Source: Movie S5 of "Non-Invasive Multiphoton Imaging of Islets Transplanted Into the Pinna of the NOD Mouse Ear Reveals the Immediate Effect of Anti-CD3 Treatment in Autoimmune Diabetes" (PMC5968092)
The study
The authors graft pancreatic islets into the ear pinna of mice so that immune cells entering the islets can be filmed through the skin without surgery, and use this to study anti-CD3 antibody treatment in autoimmune diabetes.

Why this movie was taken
It is the recording before any antibody, to be compared with the same area after isotype control and then anti-CD3 antibody. Islets from a NOD-scid mouse were grafted into a NOD-hCD2-GFP recipient; the text gives imaging on day 7, in the anaesthetised mouse, by multiphoton microscopy. Green: GFP T cells. Red: blood vessels (injected Q-dots). Blue/cyan: collagen (second harmonic signal). For another pinna movie, the paper says round holes in the collagen network are hair follicles. Grey-white spheres and thin coloured lines are overlays, apparently from cell tracking; the colour bar is time. Single panel, Z-stack view; 31 frames, clock 0 to 15 min, about 30 s apart. Scale bar 50 µm.

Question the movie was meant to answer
How do T cells at the islet graft move, how fast and how far, before any antibody is given?

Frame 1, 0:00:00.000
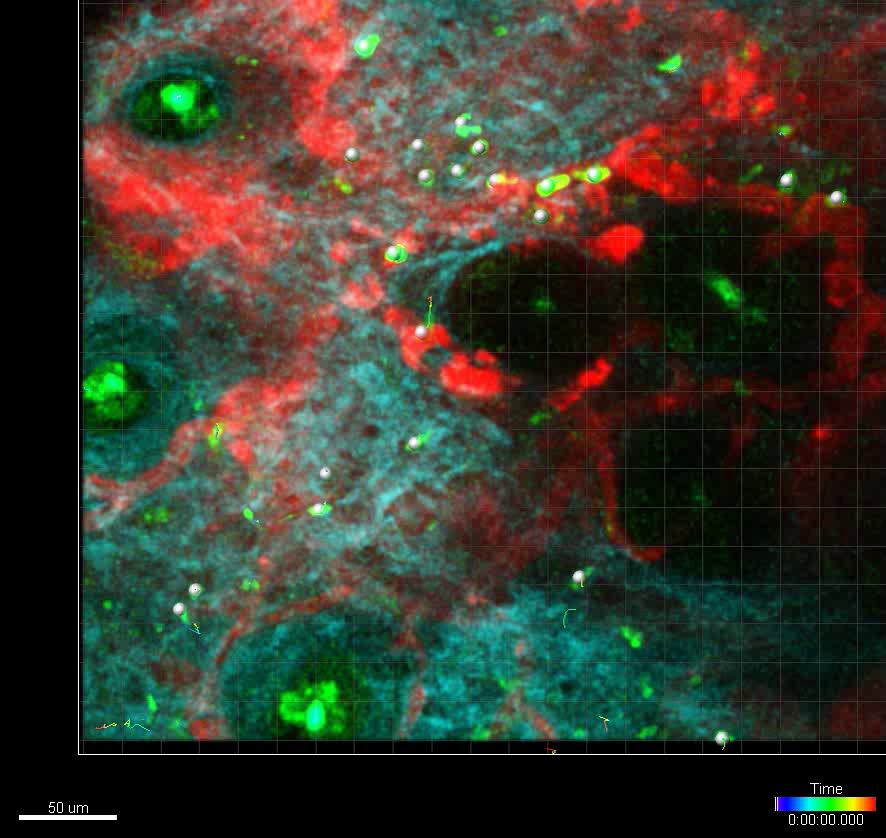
The ear dermis here hosts an islet graft that recipient T cells can reach through blood vessels and then search by crawling between collagen fibres. The donor was NOD-scid and lacks mature T cells, so GFP T cells should come from the autoimmune-prone recipient. In diabetes, such cells leave vessels, move through the stroma and slow or stop where antigen-presenting cells or islet cells display their antigen. This recording sets the baseline speed and range before anti-CD3 binds the T-cell receptor complex.

At day 7, T cells are present but scattered. Several round or slightly elongated cells lie in the collagen-rich dermis, with a cluster near the upper vessel. Two elongated cells overlap its Q-dot signal, so they may be inside it or pressed against its wall; a stack view cannot separate these. Vessels border large collagen-poor compartments, plausibly islet tissue, though no islet marker confirms it, and these contain few distinct GFP-positive cells. The bright cores inside collagen-ringed holes are probably autofluorescent hair follicles rather than T-cell clusters.

One frame cannot show motility. However, the overlaid tracks already extend beyond some cells and are mostly short, the longest clear one spanning under 20 µm, which hints at limited displacement that later frames must test.

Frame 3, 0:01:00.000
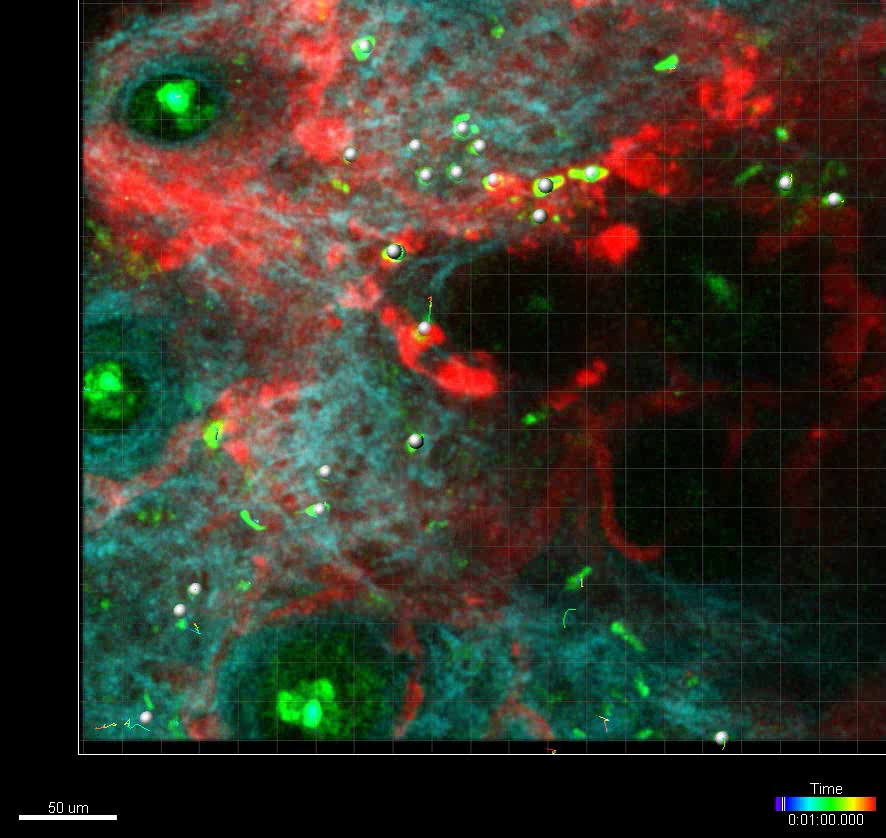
Most T cells hold their positions over this first minute. The elongated pair at the upper vessel and the neighbouring cluster shift by only about 1-2 µm, and the hair follicles and vessels shift by a similar amount, so tissue movement explains most of it. T cells crawling freely in lymph nodes would typically cover several µm or more in this time. These cells may be held by adhesion to the vessel wall, by contact with antigen-presenting cells, or simply by dense collagen; the frames cannot tell which.

Staying in place does not mean being inactive. One dermal cell below the left vessel changes from a compact spot to a curved body roughly 12-14 µm long by 30 seconds and keeps that shape, while another near the lower graft margin stretches to about 20 µm by one minute. Both may reflect actin-driven probing, but the collagen signal drops sharply over the same minute, so a depth shift that exposes more of each cell is about as likely. The tracked cell at the central vessel shifts only about 2 µm, no more than its surroundings, and still overlaps the Q-dot signal.

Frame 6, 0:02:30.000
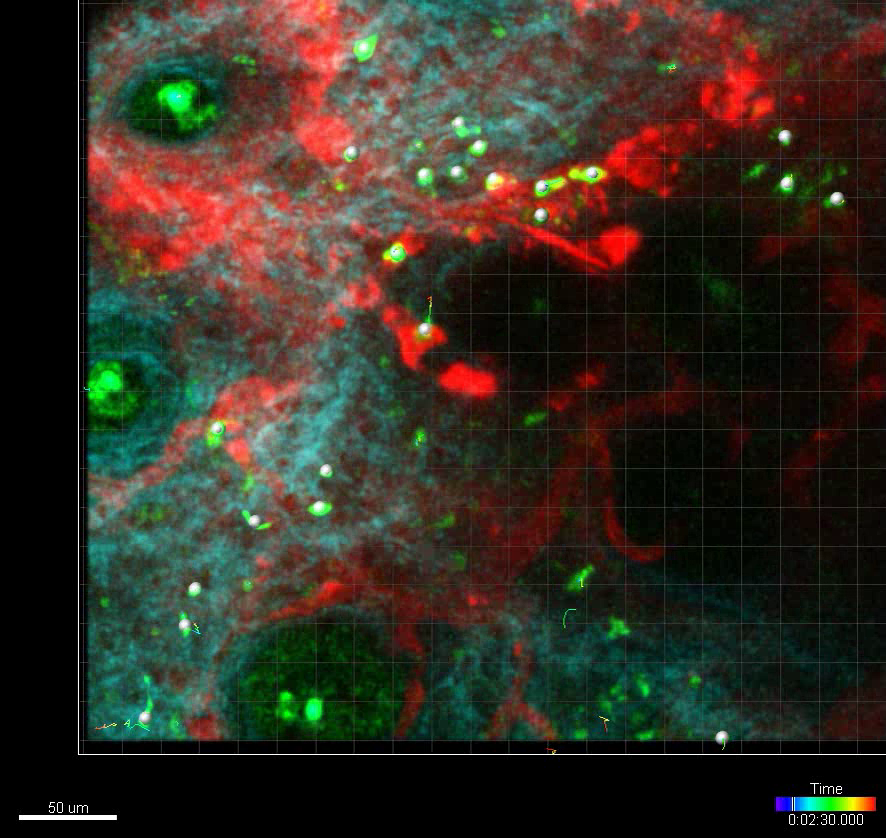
T cells remain largely confined. The pair at the upper vessel, its neighbouring cluster and the central-vessel cell shift by about 2 µm or less over 90 s, and the last still overlaps the Q-dot signal. One exception is a GFP-positive cell at the collagen edge facing the presumed islet tissue, whose centre advances about 5 µm toward the collagen-poor side, a first sign of slow crawling.

In the dermis below the left vessel, a broken GFP strand lies between one T cell and the curved cell at 1:30, over a gap of about 24 µm; the T cell is rounded in place by 2:30. To extend this far in 30 s the strand would have to grow at about 30 µm/min or more, whereas Th1 cells on fibronectin in culture crawl at about 10 µm/min (PMC7393769). A membrane process already in place and briefly in focus is therefore at least as likely as a fresh actin-driven probe. A second strand, below the central vessel, is also visible around 1:00-2:00 and gone by 2:30, which supports this. The curved cell breaks up and reappears in place, so its shape was less stable than I said.

Depth drift is clearly present, since collagen keeps dimming and the lower follicle's core shrinks. A lower-left track also jumps about 6 µm although its GFP-positive cell barely moves, so raw track speed could overstate baseline motility.

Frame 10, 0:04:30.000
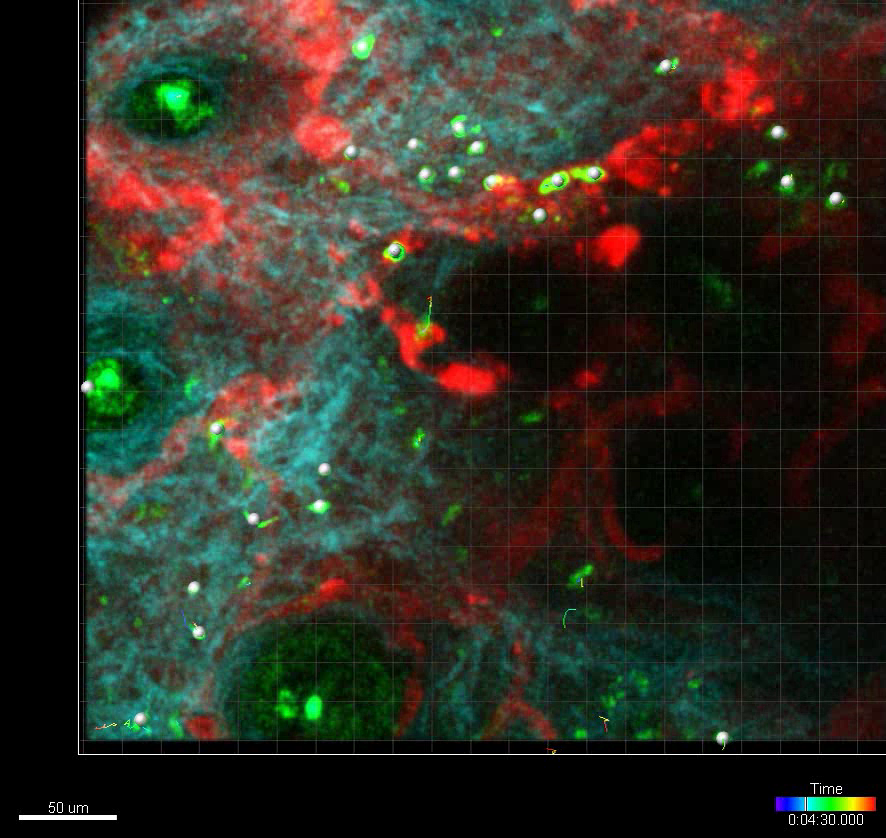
T cells remain mostly anchored, but one dermal cell above the lower-left follicle now clearly changes position. Its tracked position advances along one direction by about 8 µm over two minutes, mostly after 3:30, while the neighbouring T cell and the follicles shift by only 1-2 µm and the focus is nearly steady. At roughly 4 µm/min, this is slow interstitial crawling, probably actin-driven squeezing between collagen fibres; the frames do not show whether it follows a fibre or chemokine. The T cell at the collagen edge also creeps on by about 4-5 µm toward the collagen-poor side. Baseline behaviour is therefore mixed rather than uniformly arrested.

One T cell of the upper-vessel pair broadens into an oval by 4:00 without leaving the vessel, consistent with reshaping while adherent. Its track marker jumps about 8 µm from the cell's end to its centre, again overstating motion.

A GFP-positive cell near the lower graft margin dims by 3:00 and is barely visible by 3:30, as a thin Q-dot-filled capillary segment disappears. By 4:00-4:30 a faint GFP body lies about 14 µm from where that cell was. It may be the same cell crawling away at a different depth, but the signal is too weak to be sure of its identity.

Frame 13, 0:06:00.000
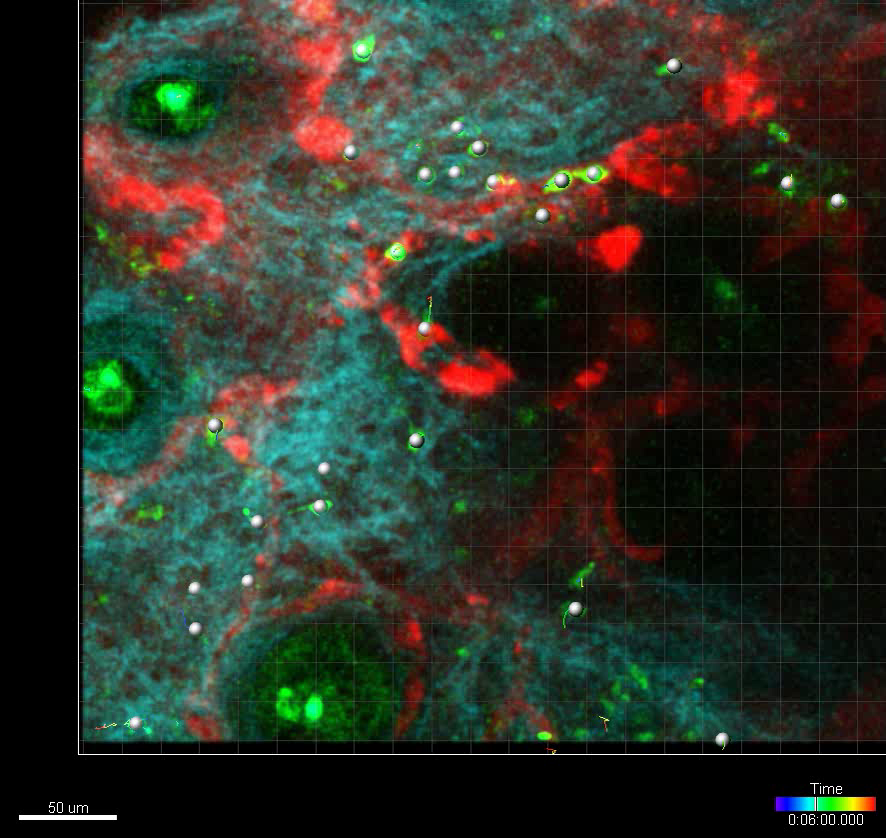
A T cell at the lower graft margin is now crawling clearly. The faint GFP body seen there at 4:30 brightens as it advances about 11 µm by 6:00, roughly 7 µm/min, faster than the earlier crawler and near the speed expected of a freely moving effector T cell. The T cell at the collagen edge advances another 7 µm or so and changes from elongated to compact. The crawler above the lower-left follicle goes no further, so its movement looks like a short burst and pause. Most other T cells, including the upper-vessel pair, stay put.

Below the left vessel, the strand between the dermal T cell and the formerly curved cell returns on the same line. It is faint across the gap at 5:00, brightest at 5:30 and about 15 µm long at 6:00, while the body stays within 1-2 µm. The separate strand below the central vessel brightens at 5:00-5:30 and fades at 6:00, almost in step, as collagen signal rises. Two strands changing together favour a focus shift across standing processes over two cells probing at once.

A compact, bright GFP body overlaps the lowest capillary at 6:00. Passage in blood, crawling and depth change all remain possible.

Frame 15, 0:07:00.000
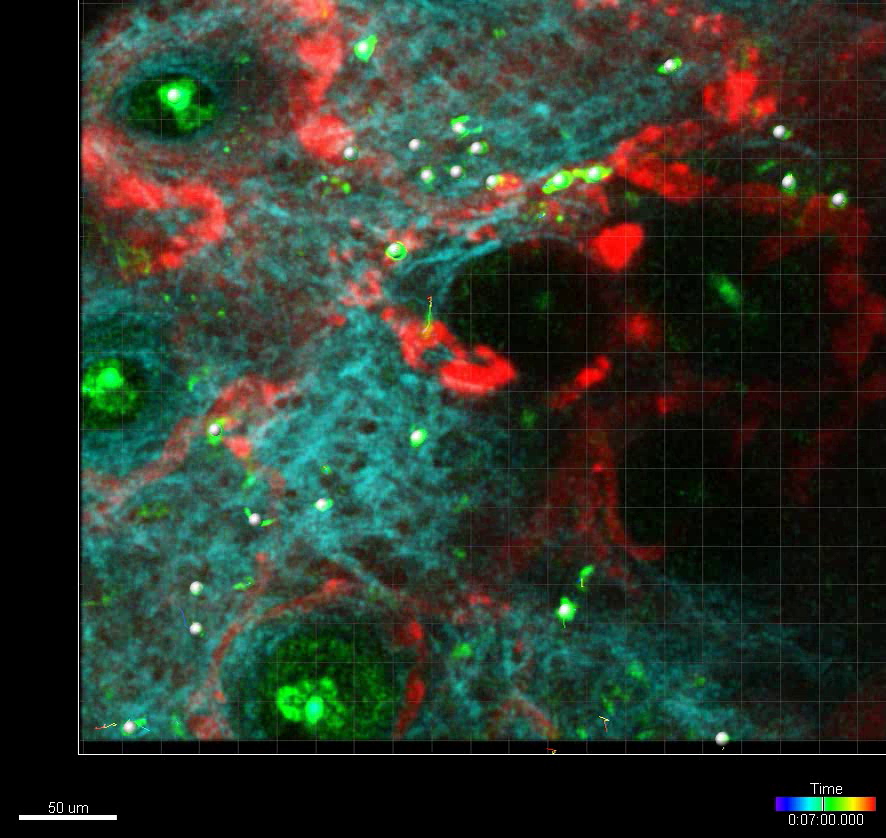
The T cell at the lower graft margin makes another step and then pauses: it becomes bright and irregular by 6:30 as it moves about 5 µm on, then stays in place to 7:00. It had been visible as a fainter body along the same line for two minutes, so crawling explains the step; the brightening may also include a depth change. Stop-and-go movement of this kind is typical of effector T cells searching tissue.

Most other T cells stay put. Below the left vessel, the dermal T cell loses its thin strand by 6:30 while its body shifts only about 1 µm. The strand below the central vessel is gone as well, and collagen is brighter, so loss of focus explains this at least as well as retraction. The neighbour shows a short lobe on the facing side, so part of the strand may belong to it; no stable contact is shown.

The bright body at the lowest capillary is gone by 6:30. A stay of one frame makes settled arrival there unlikely and fits blood-borne passage best, although depth drift remains possible. A marker also lands on the upper-left follicle's core, so automated tracks may include autofluorescent hair, not just T cells.

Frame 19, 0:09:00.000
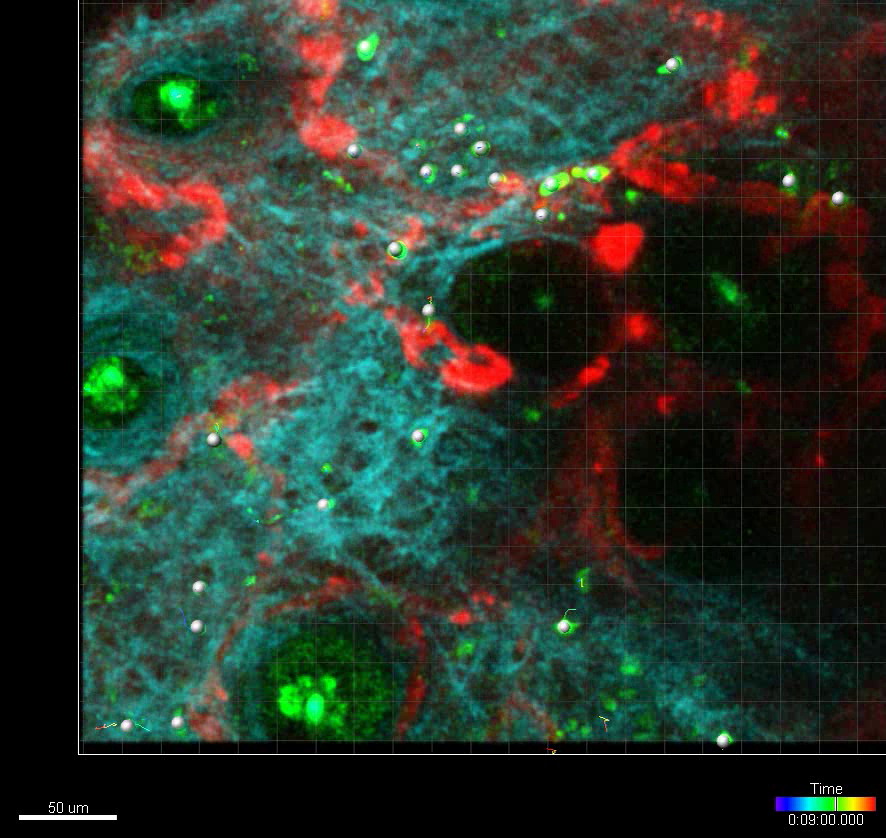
A T cell begins to move out from the central vessel. Until now its GFP overlapped the Q-dot signal; at 7:30 a lobe stands just beyond the vessel's edge, and by 9:00 the GFP is an elongated streak reaching from the wall into the collagen-poor gap, its tracked position about 6-7 µm farther out. This fits a T cell leaving the vessel, front first, though in a stack view a cell crawling off the outer wall would look the same.

At the lower graft margin, the irregular T cell advances a further 8 µm at roughly 4 µm/min, turning from its earlier course, while the adjacent follicle moves only about 1 µm. Actin-driven squeezing through the stroma is probable.

At 7:30 a very bright GFP streak, over 20 µm long and cut off by the field's edge, lies along the lower branch of the left vessel for a single frame. That is best explained by a T cell carried in the blood, so cells are still being delivered to this dermis.

Elsewhere, T cells mainly stay attached or trapped. The upper-vessel pair reshapes without leaving. The cell against the left vessel dims, while a GFP spot beside the upper vessel brightens from 7:30 in a fixed place; both probably reflect a focus shift. Fragments of the strand below the left vessel return at 8:00-9:00.

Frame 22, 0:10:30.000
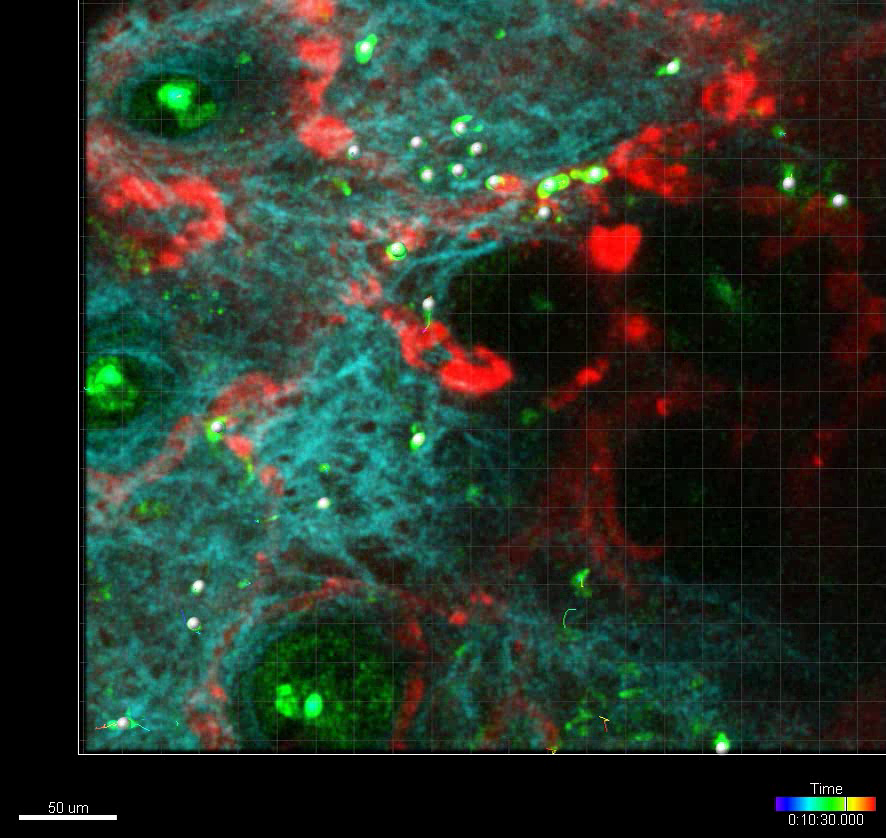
The T cell at the central vessel continues outward. Its tracked position gains about 3 µm and its body forms an elongated streak of roughly 10 µm from the vessel's edge into the collagen-poor gap, with little GFP left over the Q-dot signal. The rear appears to be following the front, as expected of a polarised T cell pulling away from a wall.

Most other T cells remain confined. The second crawler, at the lower graft margin, holds its position to 9:30, then fades; only weak GFP, about 5 µm farther on, remains at 10:00. It may be crawling out of the imaged depth, but collagen and the neighbouring follicle's core dim in the same period, so depth drift is at least as likely. Its track therefore says little about a change in behaviour.

The T cell against the left vessel is bright again by 10:00 and persists to 10:30, with its marker back about 5-6 µm. It had probably stayed near the wall throughout, so its earlier dimming looks more like a depth change than departure. A thin GFP streak leads from it along the vessel at 10:00 only, either a brief process or a cell passing in the blood.

The dermal T cell below the central vessel lengthens to roughly 12 µm while its centre moves only about 2 µm, which fits actin-driven probing in place. The upper-vessel pair stays attached or inside.

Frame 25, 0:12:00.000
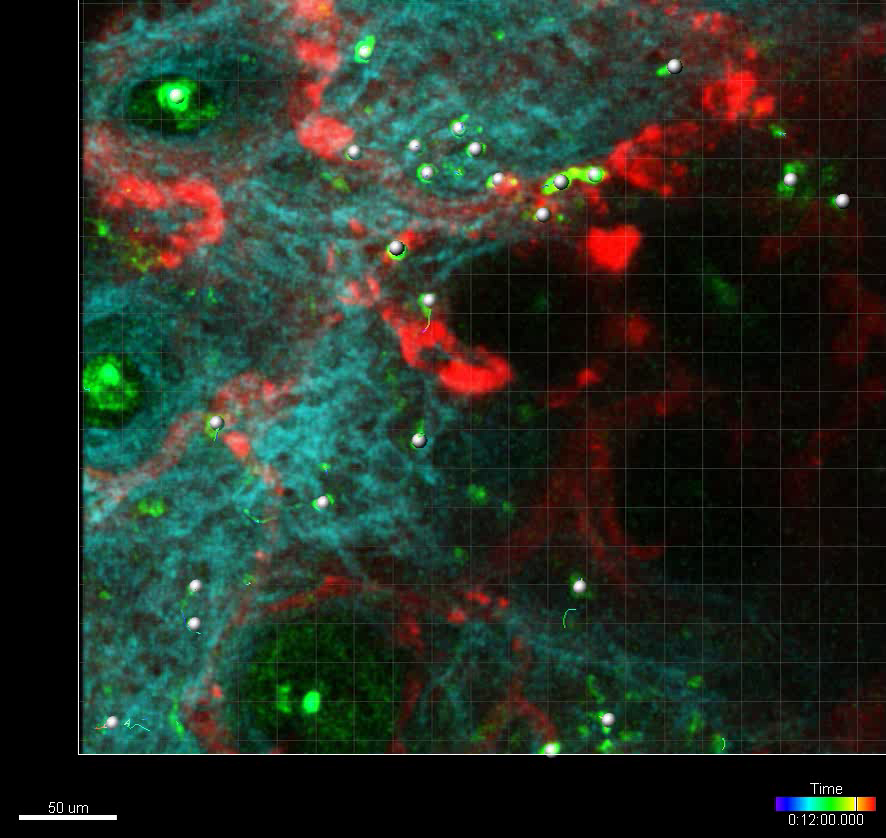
The T cell from the central vessel is now clear of it. By 12:00 its GFP forms a compact body with its tracked centre about 13 µm beyond the vessel's edge, and little GFP overlaps the Q-dots. From 6:00 to 12:00 it has moved about 14 µm, a little over 2 µm/min. Completed exit from the vessel is the simplest reading, although the view cannot prove that it began in the lumen.

Other cells move too. The lower-left T cell advances about 5 µm away from the presumed islet tissue, while the T cell at the collagen edge creeps 2-3 µm toward it. Most others stay in place. The upper-vessel pair joins into one continuous GFP band without leaving.

Below the left vessel, strand fragments reappear toward the neighbour by 12:00, and the strand below the central vessel returns in step, as collagen again dims. This weakens the case for repeated probing and strengthens that for standing processes seen at one depth.

A thin GFP streak overlies the capillary beside the lower-left follicle at 11:30 only, which fits a T cell passing in blood. The elongated cell farther down is separate: it is faintly present in the same frame and has been there since early in the recording. A GFP-positive cell by the lowest capillary is tracked from 11:00; the imaged field now extends several µm farther there, so it may have been present already.

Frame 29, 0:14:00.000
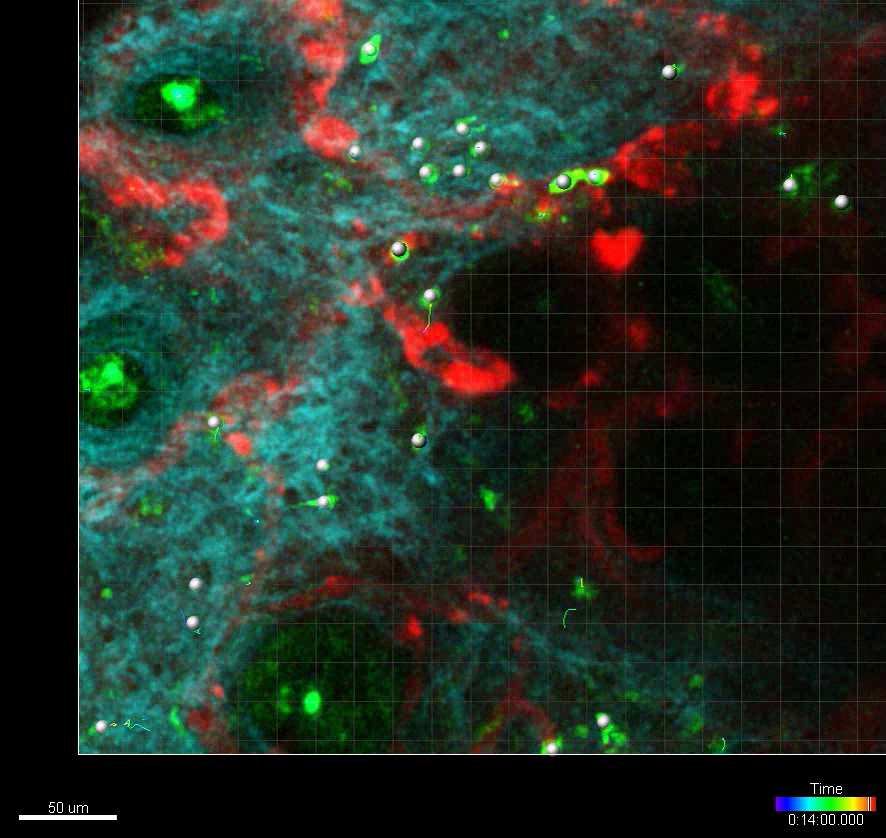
A T cell at the collagen edge beside the presumed islet tissue keeps crawling. Its centre moves about 6 µm in these two minutes as it brightens and becomes compact, continuing a slow advance that has covered nearly 30 µm since 1:00, about 2 µm/min. Persistence in one general direction through several changes of focus makes true migration much more likely than a focus effect. It is heading toward the collagen-poor side, but no chemokine or islet label shows what guides it. The automated tracking missed it.

The T cell that left the central vessel slows and spreads in the gap outside, gaining only about 2-3 µm. Such a pause could follow entry into new matrix or contact with a local cell.

Other T cells stay near fixed sites. Below the left vessel, part of the strand is still visible at 12:30; by 14:00 the cell tapers toward its neighbour and spans about 20 µm overall while its body stays within 1-2 µm. A lobe also appears on its opposite side from 12:30, so its outline does change, perhaps with the body adhered or held in the collagen mesh. The upper-vessel pair remains a continuous band, and the elongated cell beside the lower-left follicle stays in place. At the lower graft margin, one marker disappears by 12:30 although its GFP-positive cell remains, so track loss is not departure.

